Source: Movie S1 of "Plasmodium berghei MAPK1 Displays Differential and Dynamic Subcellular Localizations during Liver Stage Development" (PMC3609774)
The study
The authors make transgenic Plasmodium berghei, a rodent malaria parasite, that express GFP-tagged versions of the parasite protein kinase PbMAPK1. They infect cultured human HepG2 liver cells with sporozoites and image the live parasites as they develop inside these host cells.

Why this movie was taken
It follows the tagged kinase over time during late liver-stage development, starting at 48 h post infection (late schizont, a parasite with many nuclei in one shared cytoplasm). Green is PbMAPK1(D178A)-GFP, expressed from a constitutive promoter; D178A alters a motif thought to be needed for ATP positioning and so for kinase activity. The GFP fusion is made by the parasite; the host cell makes none. One green channel is shown, with no nuclear or membrane marker. Single panel, 80 frames; the printed clock runs from 0.00 h to 20.43 h, so frames are roughly a quarter of an hour apart. Scale bar 10 µm.

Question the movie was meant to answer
Where in the parasite is the tagged kinase during late liver-stage development, and does its distribution change with time?

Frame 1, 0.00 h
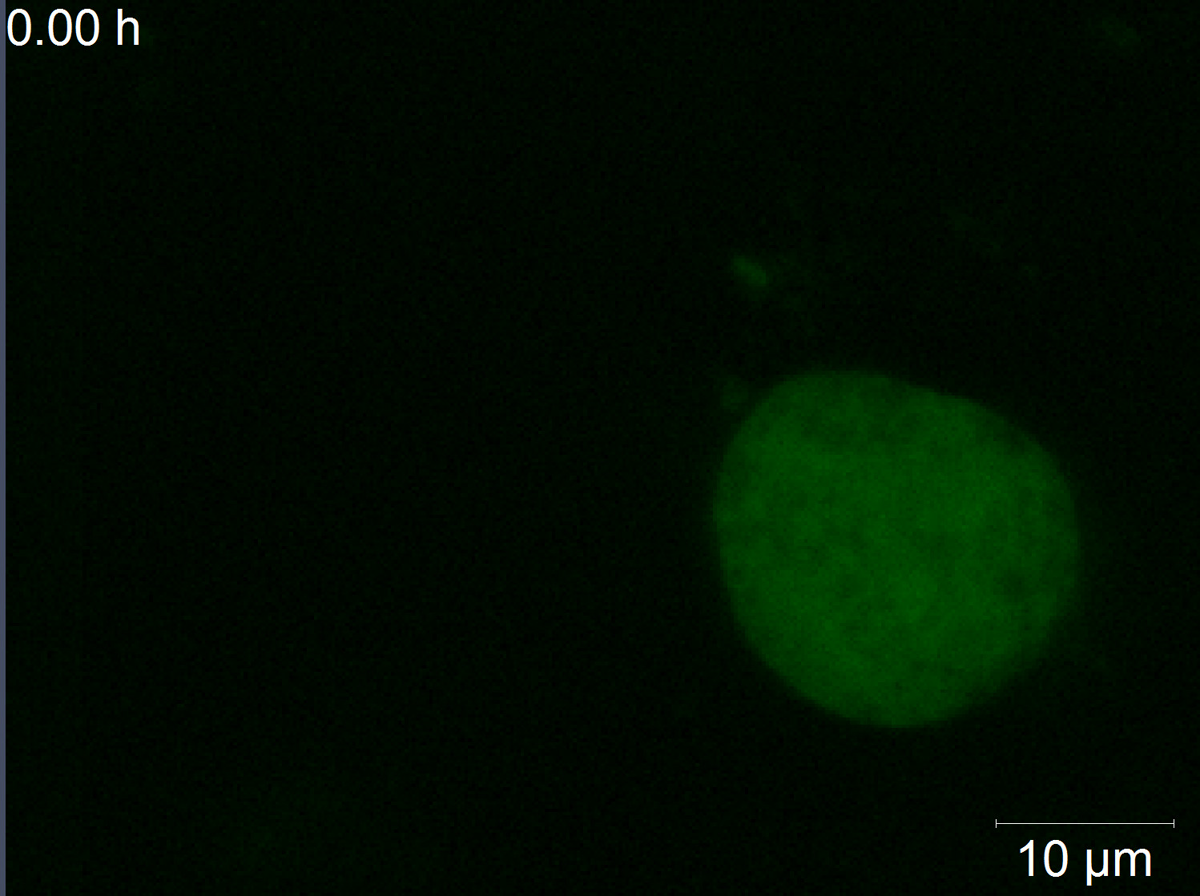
A single *P. berghei* schizont is growing inside a HepG2 cell, enclosed in a parasitophorous vacuole whose membrane separates it from host cytoplasm. At this stage the parasite is a syncytium: its nuclei divide repeatedly without cytokinesis, while its branching apicoplast and mitochondrion grow alongside them. In other work, the plasma membrane later folds inward around groups of nuclei to form large lobes (cytomeres), then goes on to enclose individual merozoites, which are freed when the vacuole membrane breaks down [PMC3164640].

MAPK1 is a parasite kinase, and the experiment asks where it sits as this programme unfolds. Because the promoter is constitutive, a redistribution of GFP would more likely reflect movement or binding of the protein than a stage-specific burst of expression. The D178A change tests whether any such behaviour needs normal kinase activity.

At 48 h post infection, the fusion fills the parasite, about 20 µm across, almost evenly, so it is behaving as a largely soluble protein. Only weak mottling, about 5% of the signal, suggests compartments that partly exclude it. A parasite packed with nuclei would look more coarsely spotted if they shut the kinase out, so the nuclei probably contain some too, though no marker shows them. The parasite's outline is smooth and undivided, with no sign of lobes or merozoites. The surrounding host cell is nearly dark, so the kinase is retained in the parasite; the faint patches outside are probably host autofluorescence.

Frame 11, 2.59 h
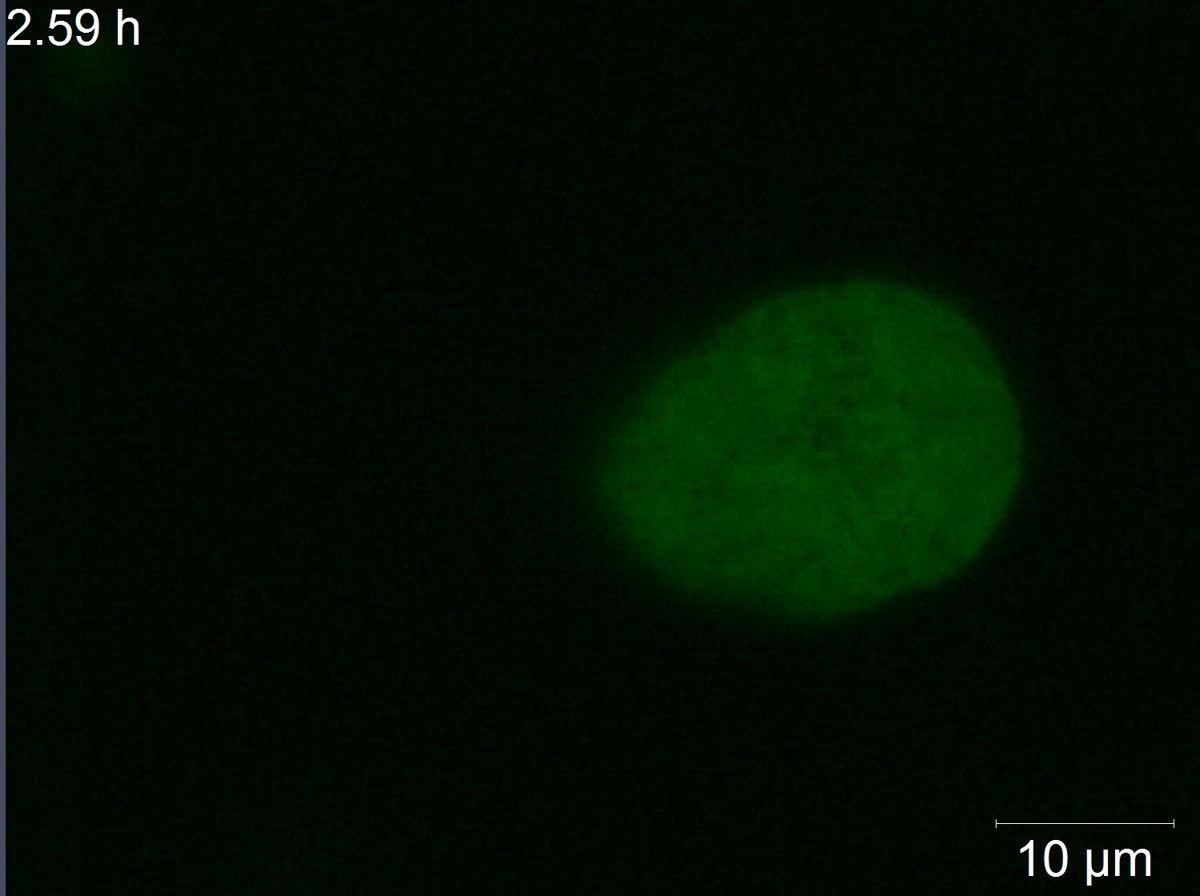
The kinase stays dispersed through the whole parasite for these 2.6 h, with no lasting accumulation at the periphery or in internal structures. The D178A fusion is therefore still behaving as a mostly soluble protein, and nothing yet suggests that it is being recruited to a membrane.

The schizont itself changes from nearly round to egg-shaped, about 24 by 18 µm, and gradually shifts by some 6 µm. Liver-stage parasites are not known to crawl once the sporozoite has transformed, so the HepG2 cell is probably moving or reshaping and deforming the vacuole it carries. The longer profile alone does not show growth, because the tapered end is blurred and the parasite may have tilted through the focal plane.

A small slit that partly excludes the kinase appears near the centre by about 2 h, then becomes a vague darker patch. It could be an organelle, a group of nuclei or an early membrane infolding, but it does not divide the parasite. The kinase dims by only about 5% while the section through the parasite widens by about 8%, so the total signal in the section is unchanged and there is no evidence of kinase loss.

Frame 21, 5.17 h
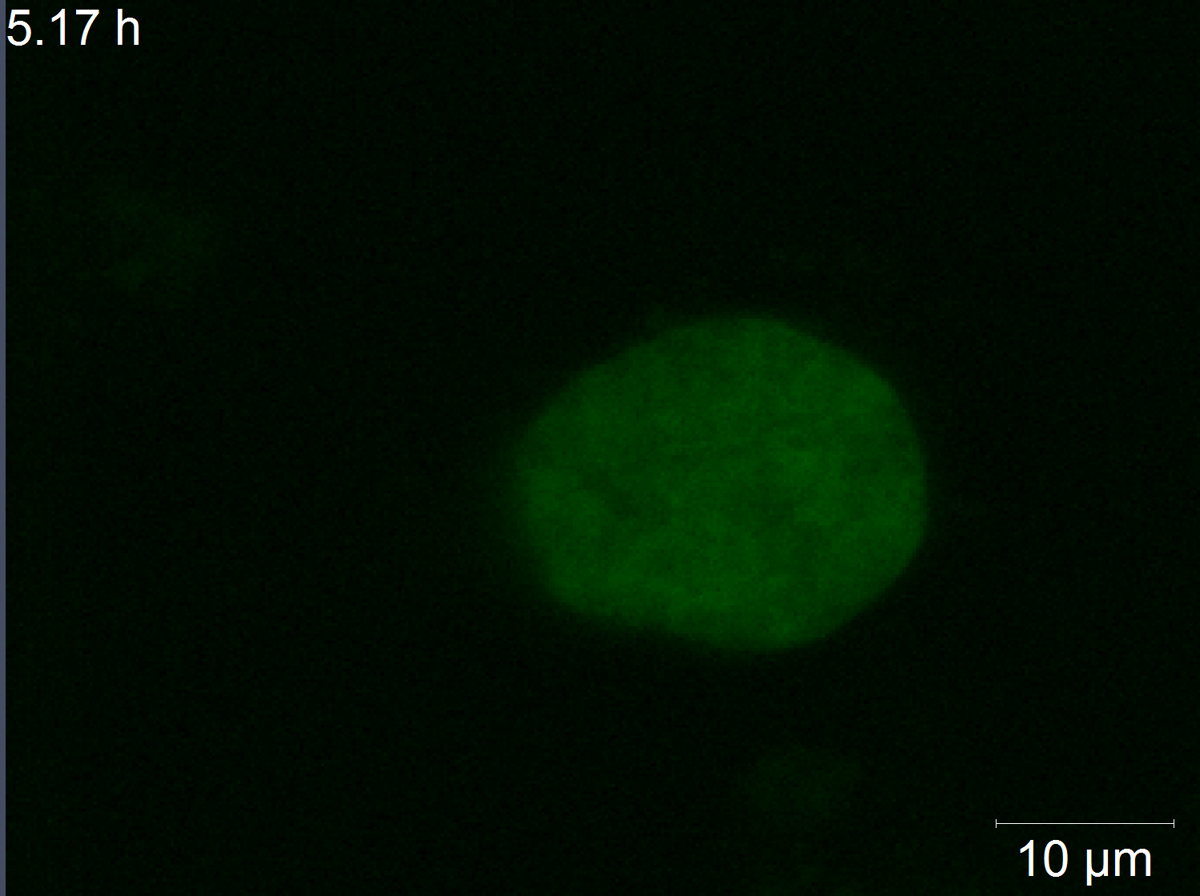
The schizont remains an undivided syncytium, and the D178A kinase stays dispersed through it, with no build-up at the periphery about 53 h after infection. One small kinase-rich spot appears inside the parasite at 4.40 h, becomes compact, shifts a few micrometres and is still distinct at 4.91 h, then is lost by 5.17 h. It lasts only about half an hour and stays single, so it could be a brief accumulation or a structure passing through the focal plane. It is not evidence of general recruitment.

Two darker patches that partly exclude the kinase, one central and one toward the opposite end, keep roughly the same places from 4.14 to 4.91 h, although the central one is faint at 5.17 h. Their persistence fits real structures, such as a vacuole, an organelle cluster or an infolding cut in section, better than noise. They do not extend into clefts or reach the edge, so infolding is not yet supported over the alternatives.

The parasite shifts about 6 µm further and loses its tapered end, yet remains roughly 23 by 18 µm. The earlier lengthening was therefore probably deformation or tilt rather than growth, with the host cell still likely carrying and reshaping the vacuole.

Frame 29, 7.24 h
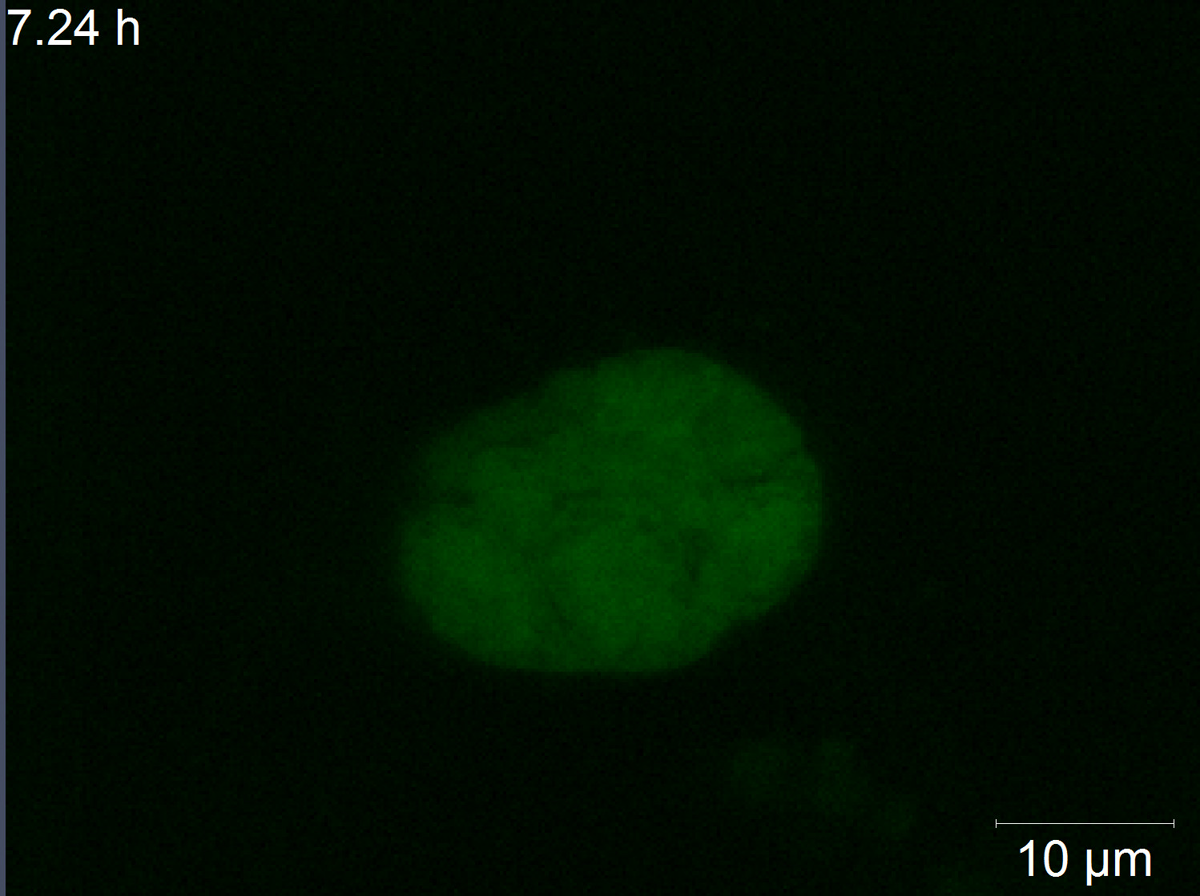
The schizont is probably starting to partition its shared cytoplasm, with its plasma membrane folding inward. One thin curved cleft that excludes the kinase is visible at 5.43 h; narrow, branching clefts become distinct around 6.46 h, and several are present at 6.98 and 7.24 h. One cleft reaches the parasite edge at a notch at 6.98 h, as an infolding from the surface would. The outline is also less smooth, with shallow indentations on opposite sides.

These clefts are sharper, narrower and more numerous than the earlier patches, so infolding now looks likelier. In other work, the plasma membrane first folds inward around groups of nuclei to make cytomeres [PMC3164640]. Without a membrane marker, elongated organelles or vacuoles remain possible. No lobe is fully separated, so this would be at most the onset of cytomere formation, about 55 h after infection.

The D178A kinase stays dispersed between the clefts and is not enriched along them or at the periphery, so its pattern changes because the cytoplasm is being reshaped, with no sign of recruitment. The parasite stays about 24 by 17 µm while drifting some 6 µm further.

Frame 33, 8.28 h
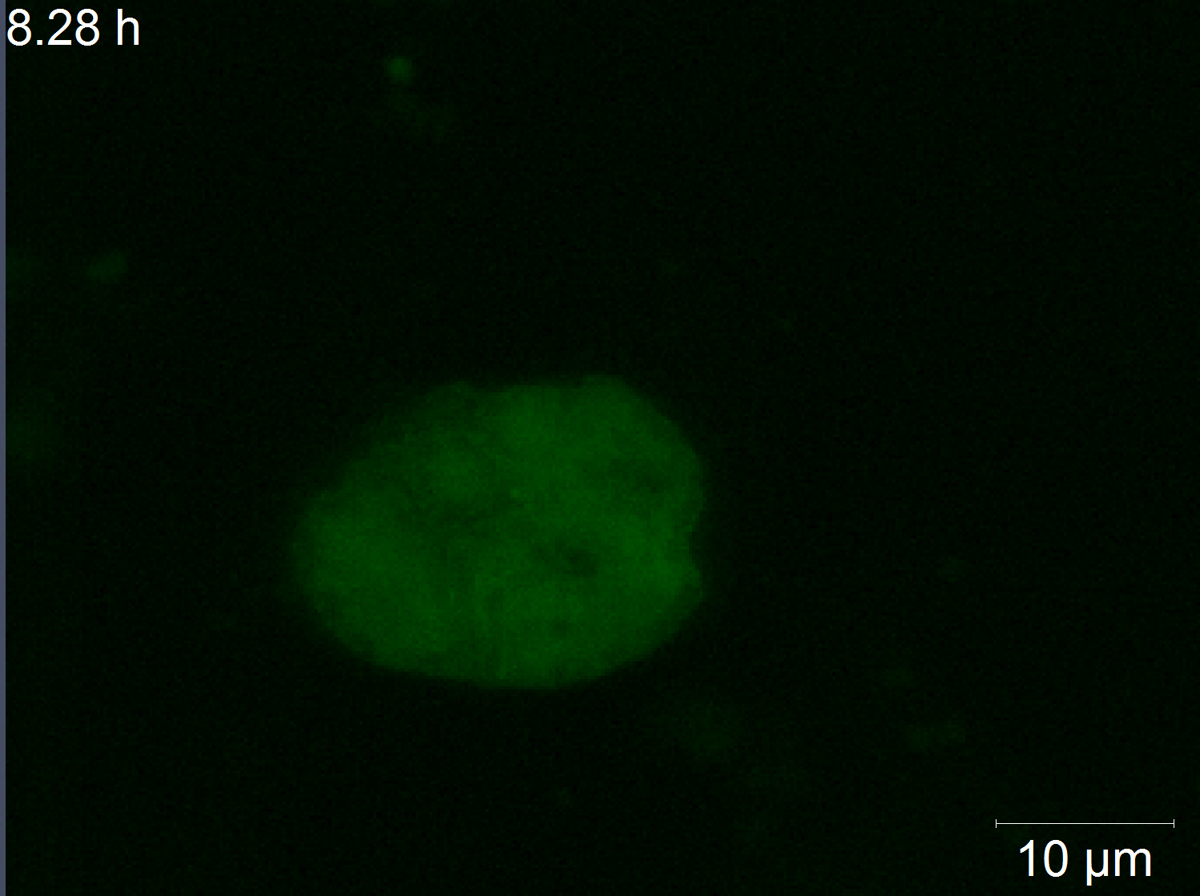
The schizont's surface becomes more lobed about 56 h after infection, which supports early infolding of its plasma membrane without yet showing division. At 7.50 and 7.76 h notches on two flanks lead into clefts, so that blunt lobes several micrometres wide bulge between them. At 8.02 h a short cleft still enters from one shoulder, and at 8.28 h a sharper notch indents another side. Individual clefts move in and out of the section and some blur, but the parasite does not return to a smooth, undivided profile. The host cell pressing on the vacuole could add some of the dents; it would not so easily explain clefts inside the parasite.

One kinase-poor pocket inside the parasite lasts the whole hour. It sits where a branching cleft lay at the start of the interval, and changes from a slit to a broader patch. This continuity makes it more likely to be an infolding cut in section or a vacuole than a passing focus effect, though no marker settles which.

The D178A kinase remains dispersed, with no enrichment along the notches, clefts or periphery. The parasite stays about 23 by 17 µm while moving another 6 µm, probably still carried by the HepG2 cell.

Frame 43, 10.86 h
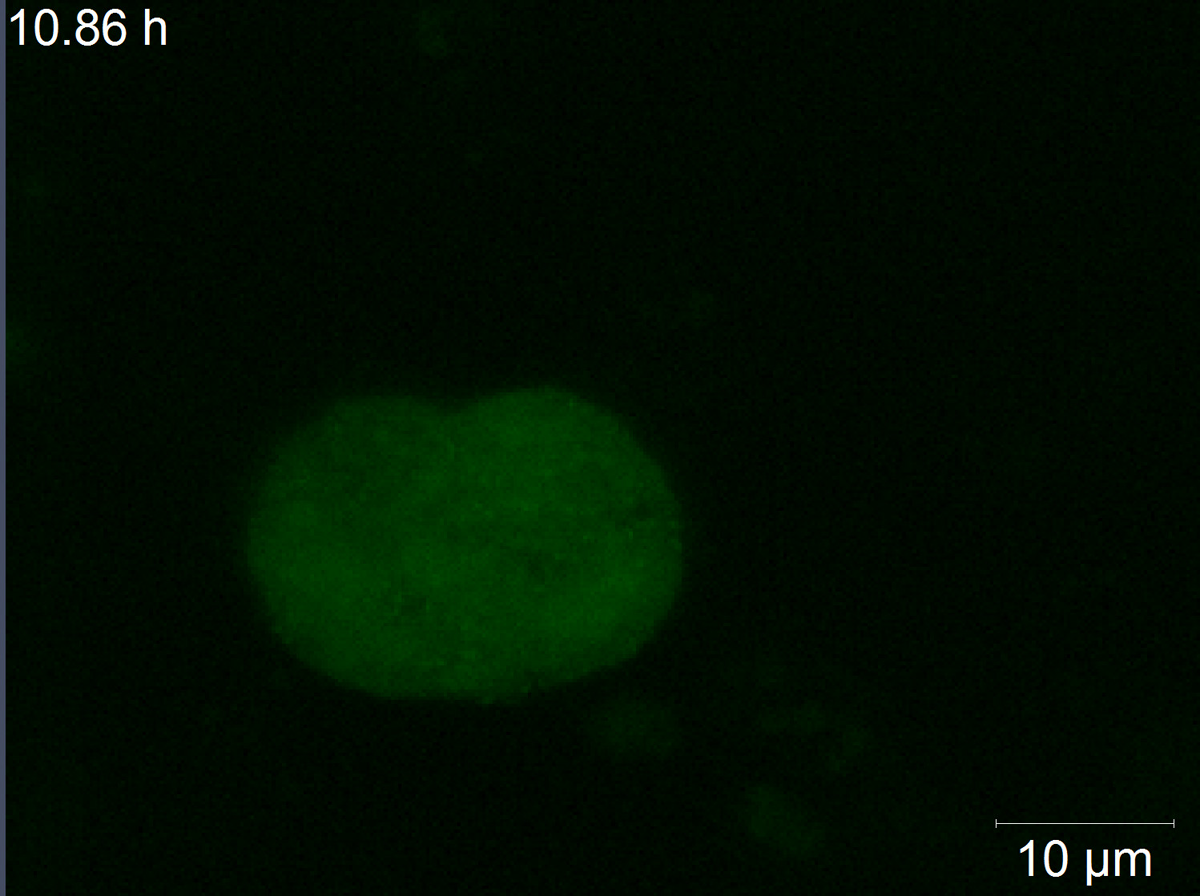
The D178A kinase is starting to collect in tiny foci about 57–59 h after infection, while clefts in the schizont persist. The first faint specks appear around 9.0–9.6 h, and a handful stand out in nearly every frame afterward. Bright specks clearly outnumber equally strong dark ones, so they are more than noise. At 9.83 h several lie in a short row where a cleft ran at 9.05–9.31 h, so the first recruitment may be at infolding membrane, though organelles following the same paths are possible. Most of the fusion remains diffuse.

A cleft enters from one flank at 9.05 h and stays to the end of the interval. The older kinase-poor pocket stretches toward it at 9.57 h, and the two nearly join at 9.83 h beside a rounded, kinase-bright lobe. This is what cytomere-forming infolding would look like in section, although the cleft does not cut the cytoplasm right through and no membrane marker confirms it.

A separate surface dip between two shoulders comes and goes, nearly flat at 10.60 h and clear again at 10.86 h, and could simply be the host cell pressing on the vacuole. The parasite, about 24 by 18 µm, shows no clear growth.

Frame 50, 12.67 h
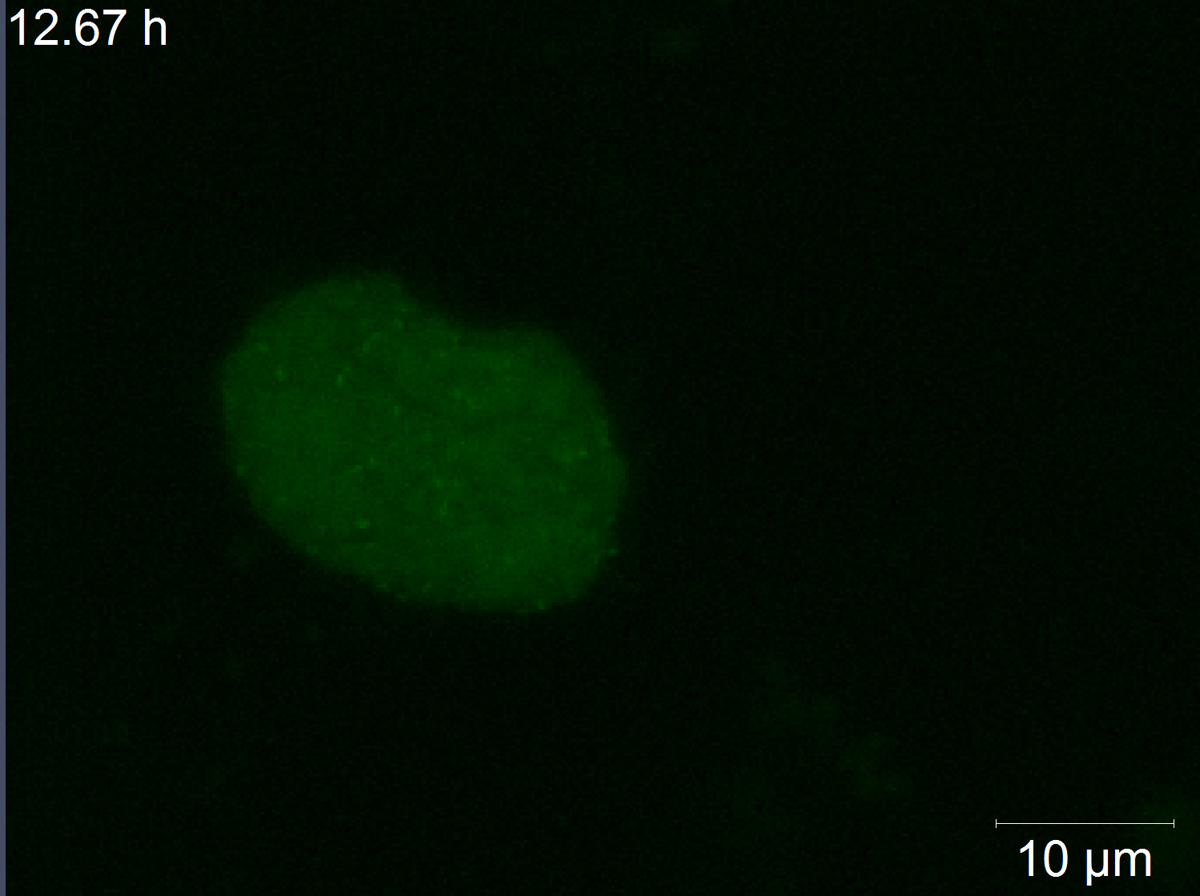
The D178A kinase is collecting in more and brighter foci within the schizont, about 61 h after infection. Roughly ten specks stand out at 11.12 h and about twenty at 12.67 h, when the dots are around half a micrometre across and some are slightly elongated. They sit closer to one another than chance placement would give. Some flank the kinase-poor cleft and pocket, especially at 11.12 and 11.90 h, and a few line the outer edge. Recruitment along infolding plasma membrane would explain this; so would vesicles, organelles or sites beside nuclei gathered at the same borders.

The cleft on one flank, with the pocket beside it, stays visible to about 11.90 h; by 12.15 h a line of kinase lies near the cleft's position, and the dark cleft and pocket then become hard to see. Most of the fusion remains diffuse, so only a fraction has been recruited, and aggregation of overexpressed protein is still possible. If D178A abolishes activity, clustering does not require the fusion's own catalysis.

The dip in the outline flattens by 11.12 h, then returns and deepens from 12.15 h. The parasite meanwhile turns and shifts about 6 µm, so the host cell reshaping the vacuole is the likelier cause of this dent.

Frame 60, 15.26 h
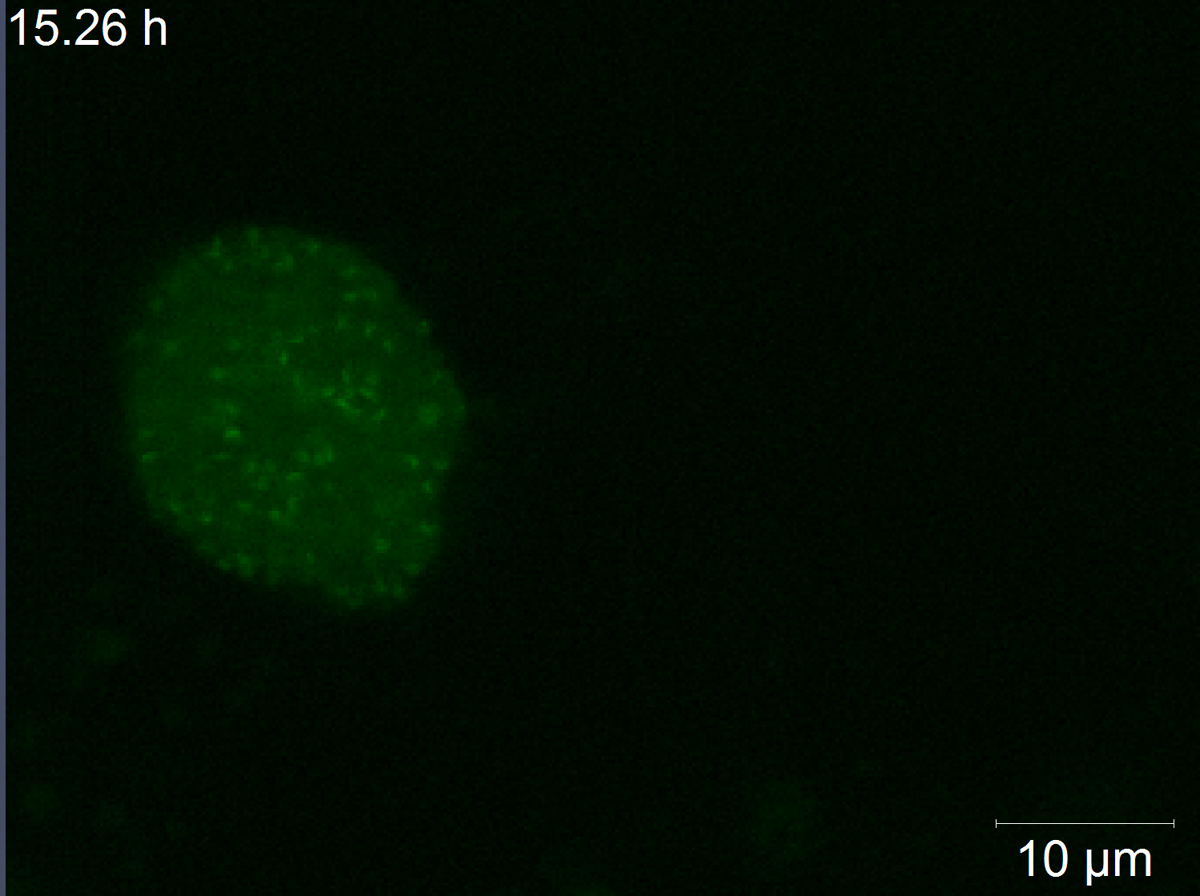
The D178A kinase is moving onto many discrete sites within the schizont by about 63 h after infection. From 12.93 to 14.48 h the foci form rows that run inward from opposite flanks and curve through the interior, leaving foci-free stretches of cytoplasm about 8 µm wide. By 15.26 h about 60 foci are visible, roughly three times as many as at the start of the interval. They are brighter, more evenly spread, and often short bars or commas. A diffuse pool remains, so only part of the fusion has been recruited.

Foci-free regions bordered by rows, and more foci along the outer edge than its area predicts, fit recruitment at plasma membrane folding inward around cytomere-sized lobes. Structures beside nuclei lined up under that membrane would look the same. Another D178A parasite in the study's z-stack at 54 h shows similar bars at the edge and in curved rows through much of its depth, so the pattern is not peculiar to this parasite or focal plane. Ordered rows make random aggregation less likely. No marker separates the options, and dark clefts are no longer obvious.

The deep surface dent flattens by 13.19 h while foci multiply, so the dent was not an advancing furrow. The parasite becomes rounder and shifts about 7 µm.

